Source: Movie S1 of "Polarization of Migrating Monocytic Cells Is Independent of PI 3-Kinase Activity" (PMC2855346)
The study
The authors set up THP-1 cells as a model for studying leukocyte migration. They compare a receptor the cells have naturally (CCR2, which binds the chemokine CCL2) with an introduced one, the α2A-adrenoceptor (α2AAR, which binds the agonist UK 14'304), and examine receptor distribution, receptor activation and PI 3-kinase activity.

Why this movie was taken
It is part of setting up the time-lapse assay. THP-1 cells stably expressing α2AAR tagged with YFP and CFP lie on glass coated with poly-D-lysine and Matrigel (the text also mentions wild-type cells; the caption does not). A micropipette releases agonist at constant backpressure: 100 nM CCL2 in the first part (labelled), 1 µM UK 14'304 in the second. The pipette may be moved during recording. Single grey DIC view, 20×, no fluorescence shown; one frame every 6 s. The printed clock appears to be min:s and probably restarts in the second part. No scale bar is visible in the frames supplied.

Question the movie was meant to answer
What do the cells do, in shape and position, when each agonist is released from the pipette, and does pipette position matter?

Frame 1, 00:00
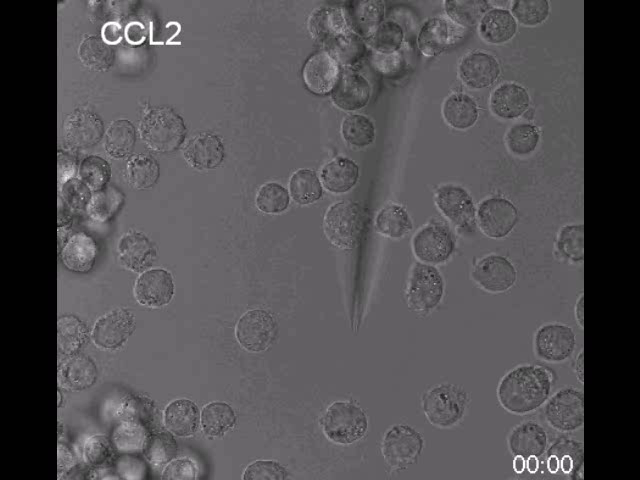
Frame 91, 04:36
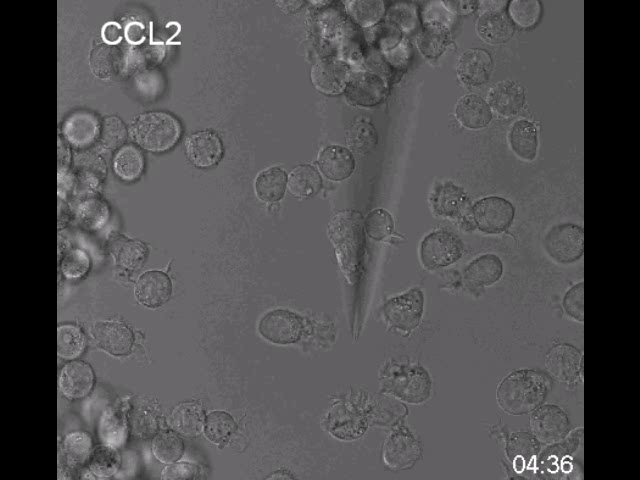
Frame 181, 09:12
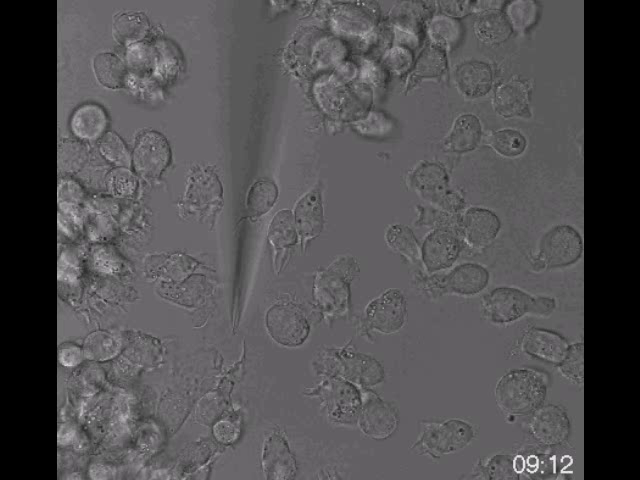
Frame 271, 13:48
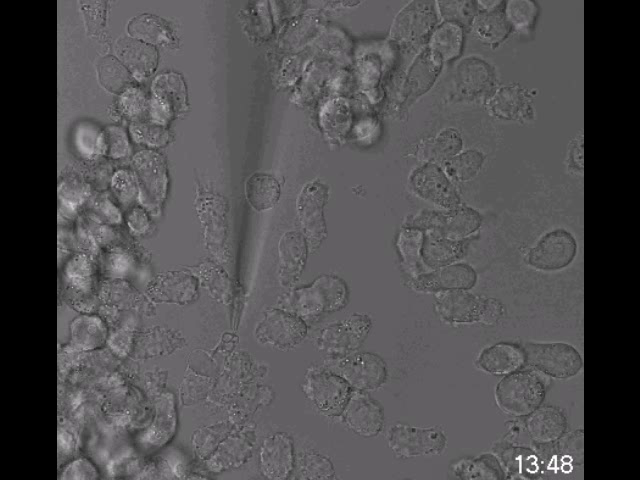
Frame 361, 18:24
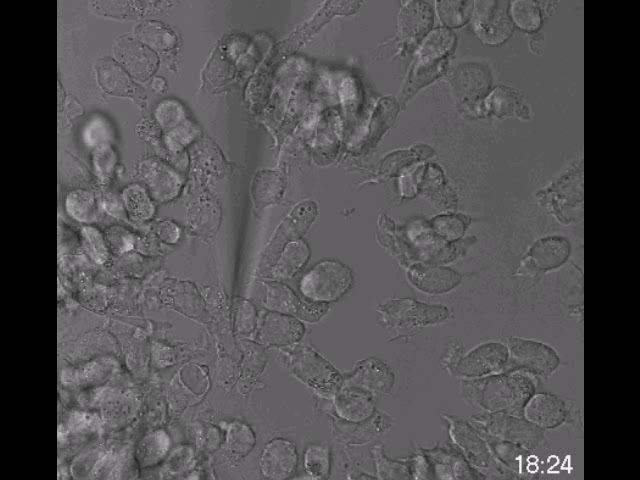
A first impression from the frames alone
Distant cells become smooth and round before they polarise. Seen: at 00:00 several of these cells have rough, finely ruffled margins. By 01:00 to 03:00 three of them are smooth, and two look brighter and rounder. They stay so until about 05:12. After the pipette is brought closer, one of the rounded cells grows spikes by 06:18 and flattens by 08:24, while the leftmost stays smooth and round. The notes describe the later ruffling but not this quiet phase. Inference: weak or nearly uniform CCL2 might briefly suppress basal ruffling or raise cortical contractility before a readable gradient arrives. The cells could also detach slightly, settle, or change appearance through focus drift. Nearby rough cells in the same focus make pure defocus less likely. This is the opposite of the early spiking seen with UK 14'304.

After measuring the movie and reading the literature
Smooth, round distant cells: probably focus and lifting
Three left-hand cells do come to look smooth and two of them bright and round, but only 1 of the 7 cells farthest from the pipette loses margin roughness by our score, against 7 of 14 nearer ones, so the look is more likely a change in focus plus two loosely attached cells rising than a quiet response to weak chemokine.

Before a monocyte crawls it must break its round shape. The first reader proposed an extra step: cells far from a CCL2 pipette first go quiet, smooth and round. The decisive tests, vehicle, frames before release and a focus reference, do not exist for this movie. What can be asked is whether distant cells lose margin roughness more than others.

The appearance is there in three cells. The leftmost (A) loses its rough rim within about 36 s, its large neighbour C loses a tuft, and D turns bright between frames 49 and 57. A and D become bright and round. By score, though, margin fine structure falls 10% or more in only 1 of the 7 cells farthest from the tip (D) and in 7 of 14 nearer ones, and the change does not track distance (Spearman 0.19, p 0.40). The score responds to a cell that visibly grows spikes (4.3 to 6.0), but rising rim contrast may inflate it in A and B, so A's early change rests on the eye.

What does change is brightness. Interior brightness rises in 19 of 21 cells across the field, and rim contrast rises over 1.5-fold in 6 of 8 left-hand cells. D and A also brighten far beyond their neighbours in one short interval without a stage jump. They resemble clump cells above the glass, D settles again, and A later overlaps a neighbour's outline. I infer a focus change across a tilted field plus two cells lifting.

Some results go against this. Brightening is larger in farther cells (0.47, p 0.03), and left-hand rim contrast rises with distance (0.76, p 0.03). Tilt or the clump could explain that, but a distance effect is not excluded. B and S1 do not brighten, and shading could explain the left-right order.

The claimed contrast with UK 14'304 is doubtful. One S2 cell is smooth and round by 24 s, in DIC and YFP, and one S6 cell rounds before extending a front, but two other S2 outlines show no clear drop. Early microvillus breakdown after chemokine is already described in leukocytes, so even a real smoothing would be an expected kind of event.

The paper does not report or plot such a phase in its text or Figs 2 and 4-8. Verdict: a real appearance in three cells, two of them strong; cause untested, most likely focus and cell height. A focus-locked repeat with vehicle would settle it.

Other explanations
R1. Weak or near-uniform CCL2 suppresses ruffling or raises contractility in distant cells (about 10%). Needs vehicle and pre-release frames: cannot be run. For: A's early rim change by eye; brightness and left-hand rim contrast rise more with distance. Against: margin score falls in only 1 of the 7 farthest cells versus 7 of 14 nearer, and does not track distance (0.19, p 0.40); R1, R3, R4, as far as C and D, gain 16-27% margin structure and lose rim contrast; A and D change at different times.
R2. Ordinary receptor-driven loss of fine projections early in polarisation, not tied to distance (about 15%). For: margin score falls 10% or more in 8 of 21 cells, mostly nearer ones; one S2 cell is smooth and round by 24 s in DIC and YFP (0.030 to 0.018); one S6 cell rounds by 20 s. Against: the score rises 10% or more in 9 of 21; the other two S2 cells show no clear YFP drop (mid 0.035 to 0.029; left flat), S2 DiD shows none, and tracking fails late; A and C do not polarise promptly.
R3. Pure global defocus (about 7%). Against: D's single-cell jump beside sharp neighbours.
R4. Compression of frame 1 (about 3%). It is blocky, but the change continues through frames 5-13.

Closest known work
Nearest opened: PMC7073024 (passages), review: chemoattractant receptors can trigger breakdown of microvilli through transient ERM dephosphorylation, citing Nijhara 2004 on Rac1 and microvillus collapse in chemokine-activated T cells (original not opened). Same: early loss of fine surface projections after chemokine. Different: linked to spreading, no minutes-long rounding of distant cells. Left as new would be only the distance or weak-signal dependence, which the margin counts do not support.
PMC3355119 (passages): same group, monocytes in the same pipette assay; cells polarise quickly, return to a spherical shape after pipette removal, and medium alone does not polarise them (not shown). Rounding there follows loss of attractant, not weak arrival.
PMC2855346: source paper, opened.
PMC10245588 (abstract only): biphasic neutrophil volume response, spreading-mediated loss first. Different cell and measure.
PMC3795335 (opened, no match for cringe or rounding terms). Two Dictyostelium cringe-type searches found no direct match.

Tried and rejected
Fourier roughness of a tracked outline in Movie S1: did not separate spiky from smooth cells. Signed edge slope: flips sign in B and S5 when two edges compete. Pipette-tip sharpness as focus reference: rises from frame 65-81 as a cell nears the tip. Cell radius: edge shifts with the halo. Gaussian blur of frame 5 lowers the margin score more than observed, but it is not DIC defocus; if defocus did act like blur, it would predict a larger score fall than seen. S2 outline scores: no consistent change, tracking lost late. UK 14'304 part of Movie S1: viewed, not scored per cell.

